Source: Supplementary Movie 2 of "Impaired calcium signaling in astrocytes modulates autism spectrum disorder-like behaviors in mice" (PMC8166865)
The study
The authors use mice lacking the type 2 IP3 receptor (IP3R2), a calcium-release channel of intracellular stores, to ask what astrocyte signalling does in the medial prefrontal cortex (mPFC) and in behaviour.

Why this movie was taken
It belongs to a set of four comparing wild-type and IP3R2 knockout slices, each given a puff of plain ACSF or of CNO. This one is knockout with ACSF, the vehicle without CNO. Astrocytes in an acute mPFC slice express hM3Dq-mCherry, a receptor activated by CNO, and ATP1.0, a membrane GFP-based sensor of extracellular ATP that brightens when it binds ATP. Two-photon imaging at 920 nm, 25x objective; one greyscale panel, presumably the ATP1.0 channel. A glass pipette near the target astrocyte delivers a 200 ms pressure puff. The methods give 0.129 s per frame and measurement from 60 s before to 60 s after the puff; how the movie's 149 frames map onto this, and the puff frame, are not stated. No clock or scale bar.

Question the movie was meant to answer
Does ATP sensor fluorescence change during the recording in knockout astrocytes given ACSF, and if so when and where?

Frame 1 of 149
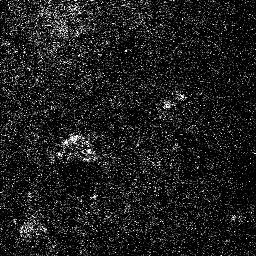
Astrocytes in this medial prefrontal slice carry ATP1.0 on their outer membrane, so the sensor reports ATP in the narrow space around the cells; GRAB sensors of this kind are built on the P2Y1 receptor and also respond to ADP, the first breakdown product [PMC10830686]. In wild-type astrocytes, a Gq-coupled receptor such as hM3Dq makes IP3, and IP3R2 lets calcium out of the endoplasmic reticulum; that calcium rise is thought to promote ATP release, by routes still debated. These cells lack IP3R2, and the puff contains no CNO, so neither the designed trigger nor the main store-release channel is in play. What remains to be tested is whether fluid pressure alone releases ATP, since stretch can release ATP from cultured astrocytes [PMC6063199] and damaged cells can leak it, or whether ATP drifts spontaneously.

At this moment the tissue looks to be at rest, presumably before the puff. Sensor signal is weak and close to the photon noise, with an arc-shaped cluster of brighter membrane that is probably an astrocyte's cell body and thick proximal processes, a smaller pair of patches on another cell or process, and diffuse haze that may come from fine processes. The rounded dark area beside the arc could be an unlabelled neuron or a vessel. Brightness here reflects sensor expression and focal depth as well as ATP, so only change over time can reveal release.

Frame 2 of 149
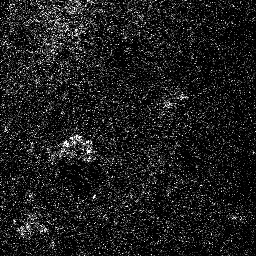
The knockout astrocytes stay at rest over this single-frame step, with no sign of ATP being released. The arc-shaped cell body, the smaller pair of patches and the more diffuse patches elsewhere keep the same places and about the same overall signal; only their fine grain changes, as expected when few photons are collected from each point of membrane. The slight differences in the haze are no larger than this flicker and do not spread outward from any cell, as released ATP probably would.

The persistence of the arc and patches confirms that they are real sensor-bearing structures, so they can serve as the baseline. Sensor brightness does not give the resting ATP level, which in brain tissue is generally kept low by ecto-enzymes that break ATP down. A gradual change would not be resolved in one step, so this comparison excludes only a large, abrupt rise.

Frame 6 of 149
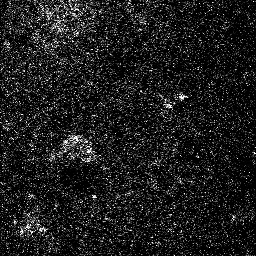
The knockout astrocytes remain at baseline, and nothing in these frames suggests ATP release. The arc-shaped cell body, the paired patches and the hazy region keep their places and approximate signal. The paired patches look slightly crisper now, but their contrast varies from frame to frame without a steady climb, and no brightening spreads into the surrounding tissue.

The arc briefly shows as a bright rim around a dimmer centre before blurring again. That fits a membrane sensor outlining a rounded soma, with a small focus shift or photon noise probably deciding how clearly the edge appears. A local ATP rise is less likely, since bound sensor would probably not return to baseline within one frame.

This stability extends the baseline only slightly: a slow drift or small release could still hide in the noise, and with the puff frame unknown it does not yet test the response to pressure.

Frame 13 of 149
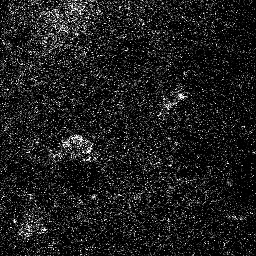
The knockout astrocytes still show no sign of releasing ATP. Sensor signal on the arc-shaped cell body, the paired patches and the hazy neuropil varies only as much as it does between neighbouring frames, and no brightening builds up or spreads from any cell.

The paired patches now join into a short oblique streak, but they have linked and separated repeatedly over this interval, so the same membrane is probably being sampled with few photons, perhaps with slight focus shifts. The two patches may therefore belong to one thin astrocyte process or endfoot rather than to separate structures. The rim around the arc's dimmer centre also recurs, which supports a membrane outline and makes a brief ATP rise there less likely.

With neither CNO nor IP3R2, this quiet is expected, but it cannot be credited to the knockout: unstimulated wild-type astrocytes might look the same, and the puff may not have happened yet.

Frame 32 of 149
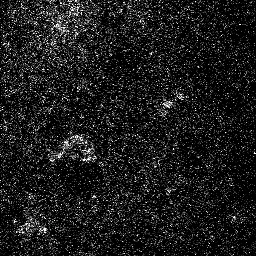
The knockout astrocytes still hold a steady baseline, with no sustained rise in ATP sensor signal on any cell and no brightening spreading through the neuropil. The arc's interior is dimmer in this frame, so the arc looks like a thin arch with open limbs, but it was ordinary in the frames just before, and the paired patches keep their usual signal. A change confined to one frame and one part of a cell is better explained by sparse photons than by ATP, which should brighten neighbouring membrane together and for longer.

Taken over the frames so far, the arc keeps one stable form: a dome of bright membrane closed by a fainter border along its base, around a dimmer centre, with its flat side against the round, sharply bounded dark area. Membrane label outlining a dimmer interior is what a cell body sectioned through its middle should show, so an astrocyte soma lying against an unlabelled neuron or vessel is the likelier reading, although a thick process wrapping it is not excluded.

The longer stretch makes a large spontaneous release less likely, but pressure sensitivity remains untested unless the puff has already occurred.

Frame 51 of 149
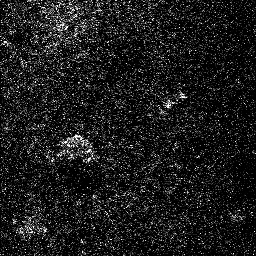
The knockout astrocytes remain at baseline, with no ATP sensor rise that builds on any cell or spreads through the neuropil. The arc's interior, dim at frame 32, is unusually bright in this frame, but it was dim again two frames either side of ordinary values and shows no build-up beforehand. The paired patches stay within their usual scatter throughout the interval. Such independent jumps from frame to frame fit few photons per point of membrane better than changing ATP, which should rise and fall over several frames and reach the membrane next to it.

The rim-like and filled appearances of the arc are therefore probably the same cell body sampled unevenly, with its membrane outline lasting and its apparent filling not.

If the movie evenly spans the stated minute on each side of the puff, the puff would fall near its middle, and this would still be baseline. That timing is a guess, so the quiet cannot yet be read as insensitivity to pressure.

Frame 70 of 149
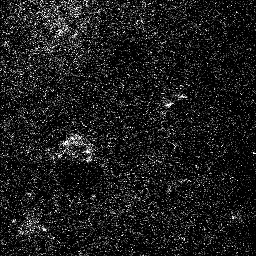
The knockout astrocytes remain at baseline, with no ATP sensor rise that persists on any cell or spreads into the neuropil. A bright spot stands out on one limb of the arc. The spot is a lasting feature of that limb whose brightness flickers from frame to frame, and the rest of the arc does not brighten with it, so it is probably a fold or process root sampled with few photons rather than local ATP release.

The arc, the paired patches and the dark area also keep their relative positions. A pressure puff close to the cell could nudge the tissue, so the lack of a visible shift fits a puff still to come, though a gentle one might move nothing. Sensor signal on the arc slips by only about 4% across the baseline so far, a slight bleaching or focus drift that could not hide a large rise. If the puff falls at mid-movie, still a guess, the coming frames would be the first test of pressure alone.

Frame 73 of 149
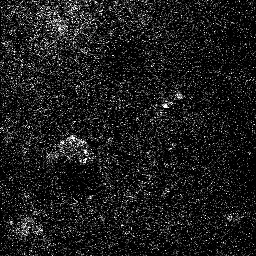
The tissue is pushed abruptly sideways within this frame, with no sign of ATP release accompanying the movement. Through frame 72 the astrocytes hold position. Now the arc and the dark area beside it move by about a tenth of the arc's width, the paired patches by less, and the haze near the opposite edge of the field hardly at all. None of them brightens beyond its usual flicker.

The movement is thus uneven. The unmoved tissue lies along the edge that is probably scanned first, so the push may have arrived partway through the frame; tissue nearer the pipette may also have moved more. Either way, slice drift or a stage shift, which should be slow or uniform, is less likely than the pressure puff striking the slice, and the timing near mid-movie fits.

If this is the puff, pressure has not caused an immediate, large ATP release. A slower one could still appear, since sensor signal would rise as ATP accumulates and spreads.

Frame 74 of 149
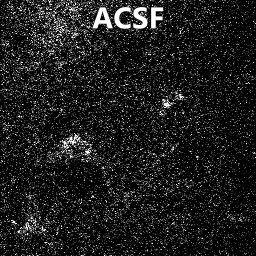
The tissue springs back after the push as the ACSF label appears, and the astrocytes show no immediate ATP release. The arc and its neighbours recover roughly two-thirds of the displacement seen at frame 73, leaving a small offset that is now nearly the same across the whole field, including the region that had not moved. A sharp push followed at once by recoil is what elastic brain tissue should do under a brief pressure pulse, so the puff is now the likely cause, with the label placed one frame after its onset.

Sensor signal does not rise with the recoil. The arc's crest and the paired patches stay within their usual flicker, and the neuropil between them does not brighten. So fluid pressure has not visibly opened a fast ATP-release route or ruptured cells here. A slower release could still follow, and must now be separated from focus changes caused by the remaining displacement.

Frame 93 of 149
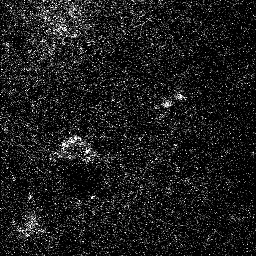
The knockout astrocytes release no detectable ATP after the ACSF puff. The arc's interior is around 10% brighter than baseline over the first dozen or so frames and then returns toward it, while the arc's crest and spotted limb are several percent dimmer and the arc as a whole does not brighten. Released ATP should raise the whole cell outline and the nearby neuropil, and neither rises. Opposite changes within one cell fit a slightly different optical section after the push, with the membrane rim less sharply in focus.

The tissue settles at the small offset left by its recoil and moves no further, as expected if the slice recovered incompletely after the pulse.

This weakens the idea of a slower pressure-evoked release, for instance through stretch-sensitive channels. How much it does so depends on the uncertain frame timing. Three of the seven labelled frames repeat earlier ones, so the quiet since the label lasts about 2 s at the acquisition rate, or roughly 13 s if the movie spans both minutes. Small releases, or purines cleared rapidly by ecto-enzymes, could remain below the noise.

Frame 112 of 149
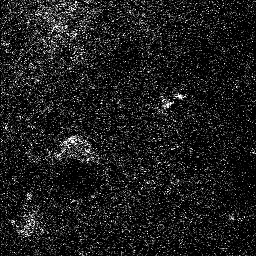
The knockout astrocytes still show no detectable ATP release after the vehicle puff. Sensor signal on the arc, the paired patches and the hazy neuropil stays within its usual flicker. The arc's interior looks filled in this last frame, but it has stayed near its usual level over the interval.

A small streak of membrane in the neuropil beyond the dark area stands out at frame 99 and is weak again in the next frames. The streak is a fixed structure, probably a thin astrocyte process beside a second rounded dark profile, and it was present faintly in earlier frames too. Its single bright frame does not spread, so photon noise is the likelier cause. Elsewhere, astrocytes carrying this kind of sensor have shown spontaneous, partly local ATP events [PMC10830686], but one frame on one process is no evidence of that here.

The tissue holds the small offset left after its recoil. Quiet now extends about 4.5 s past the label at the acquisition rate, or roughly 29 s if the movie spans both minutes. This further weakens a delayed pressure-evoked release. Nothing within this movie shows that the sensor here would respond to ATP, so small releases remain possible.

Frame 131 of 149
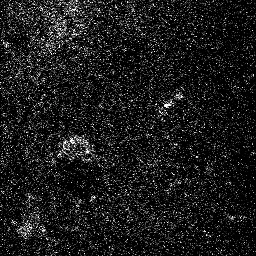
The knockout astrocytes remain quiet, with no ATP sensor rise that lasts on any cell or spreads through the neuropil. The arc ends as a nearly closed outline around a dimmer centre, as it did at frame 118, and its patchier look in between is the usual photon flicker. The paired patches stay within their usual scatter.

Taken over many frames, before and after the puff alike, the arc has this same closed outline, with its flat side against the round dark area and a thin process running from its base along the edge of that area. An astrocyte soma beside an unlabelled cell body or vessel therefore remains the best reading; soma-to-soma contact between astrocytes and some neurons is known, for example in striatum [PMC11577008].

The tissue holds its small offset. Quiet now extends about 7 s past the label at the acquisition rate, or roughly 45 s if the movie spans both minutes. On the longer reading, even a slow, pressure-evoked release large enough to detect becomes unlikely. On its own, this quiet serves as a vehicle control and does not show what losing IP3R2 does.

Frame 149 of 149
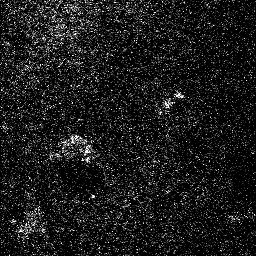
The knockout astrocytes end the recording as they began it, with no lasting ATP sensor rise on any cell or in the neuropil. One limb of the arc is brighter in the last frame, but it was dim a few frames earlier and has flickered this way before, and the membrane around it does not follow. Since the puff, the arc as a whole has stayed about 4% below its baseline average, continuing the slight early decline, while the paired patches, the haze and the neuropil stay within about 1%. These small, mixed changes fit mild bleaching and a slight focus change rather than release.

The puff label falls almost exactly at mid-movie, which fits a minute on each side, though the time scale remains unconfirmed. On that reading, neither spontaneous activity nor fluid pressure caused a detectable ATP rise here. Release too small, or cleared too fast, could still be missed. Because the tissue was visibly pushed, this is a genuine test of pressure, and it suggests that a rise in a matching CNO recording would be hard to blame on the puff itself; IP3R2's role needs the wild-type comparison.

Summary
ATP1.0 on the astrocyte membrane reports ATP in the narrow space outside the cells, and probably ADP too, since this type of sensor is built on the P2Y1 receptor [PMC10830686]. In wild-type astrocytes, CNO acting on hM3Dq should generate IP3, which opens IP3R2 and raises calcium; that rise is thought to promote ATP release. Here IP3R2 is absent and the puff carries no CNO, so the movie tests only spontaneous release and release caused by fluid pressure.

The astrocytes held a noisy but steady baseline through frame 72. At frame 73 the tissue was pushed sideways, by about a tenth of the arc's width at the arc, and at frame 74, when the ACSF label appeared, it sprang back about two-thirds of the way and then stayed put. No sustained or spreading sensor rise followed through frame 149. The arc's interior was briefly around 10% brighter while its rim dimmed, which fits a small focus change.

The puff falls about 9 s into the movie at the acquisition rate, or about 60 s if the frames evenly span both minutes. The mid-movie position fits the second reading. So does the recoil: a 200 ms puff should have displaced more than part of one frame if successive frames were only 0.129 s apart. Neither proves it.

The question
I saw no ATP sensor change in these knockout astrocytes given ACSF that could be separated from noise, bleaching or focus change, at any time or place. After the puff the arc averages about 4% below baseline, and the paired patches, haze and neuropil stay within about 1%. A lasting local rise of 20–30% would have stood out.

The other movies show what a response looks like. In the wild-type CNO recording, signal in one patch of tissue begins to climb within a few frames of the puff and reaches about three and a half times its baseline on display. The knockout CNO recording shows no such focal rise, but its tissue moves much more. The wild-type ACSF recording brightens by about 15% across the field after a large displacement, so a vehicle puff can leave a focus-related change.

The movie answers the question with limits. It argues against a large, lasting or spreading rise, but weak signal, uncertain timing and no ATP application to these cells leave small or quickly cleared release possible. One recording per condition cannot establish what IP3R2 does.

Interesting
First, the push and recoil at frames 73–74 show that the vehicle puff mechanically loaded these cells without detectable ATP release. All four recordings jump at or within a few frames of their puff label, so I am fairly confident the puff is the cause. Mapping displacement against distance from the pipette, over graded pressures, would show how much strain these cells tolerate before releasing ATP.

Second, the arc keeps a stable, closed outline of membrane around a dimmer centre, pressed against a round dark area, with a thin process following that area's edge. It is probably an astrocyte soma beside an unlabelled neuron or vessel. I am fairly sure of the arrangement but unsure of the identities. A z-stack with the mCherry channel, a vessel dye and a neuronal marker would resolve them.

Third, no clear spontaneous ATP event appeared. In other work, astrocytes carrying this type of sensor show spontaneous events that are mostly independent of calcium [PMC10830686], so loss of IP3R2 need not abolish them. They may be rare or too small for this noise; confidence is low. Longer recordings in both genotypes, with an ecto-ATPase inhibitor and a final ATP application, would test this and confirm that the sensor responds.

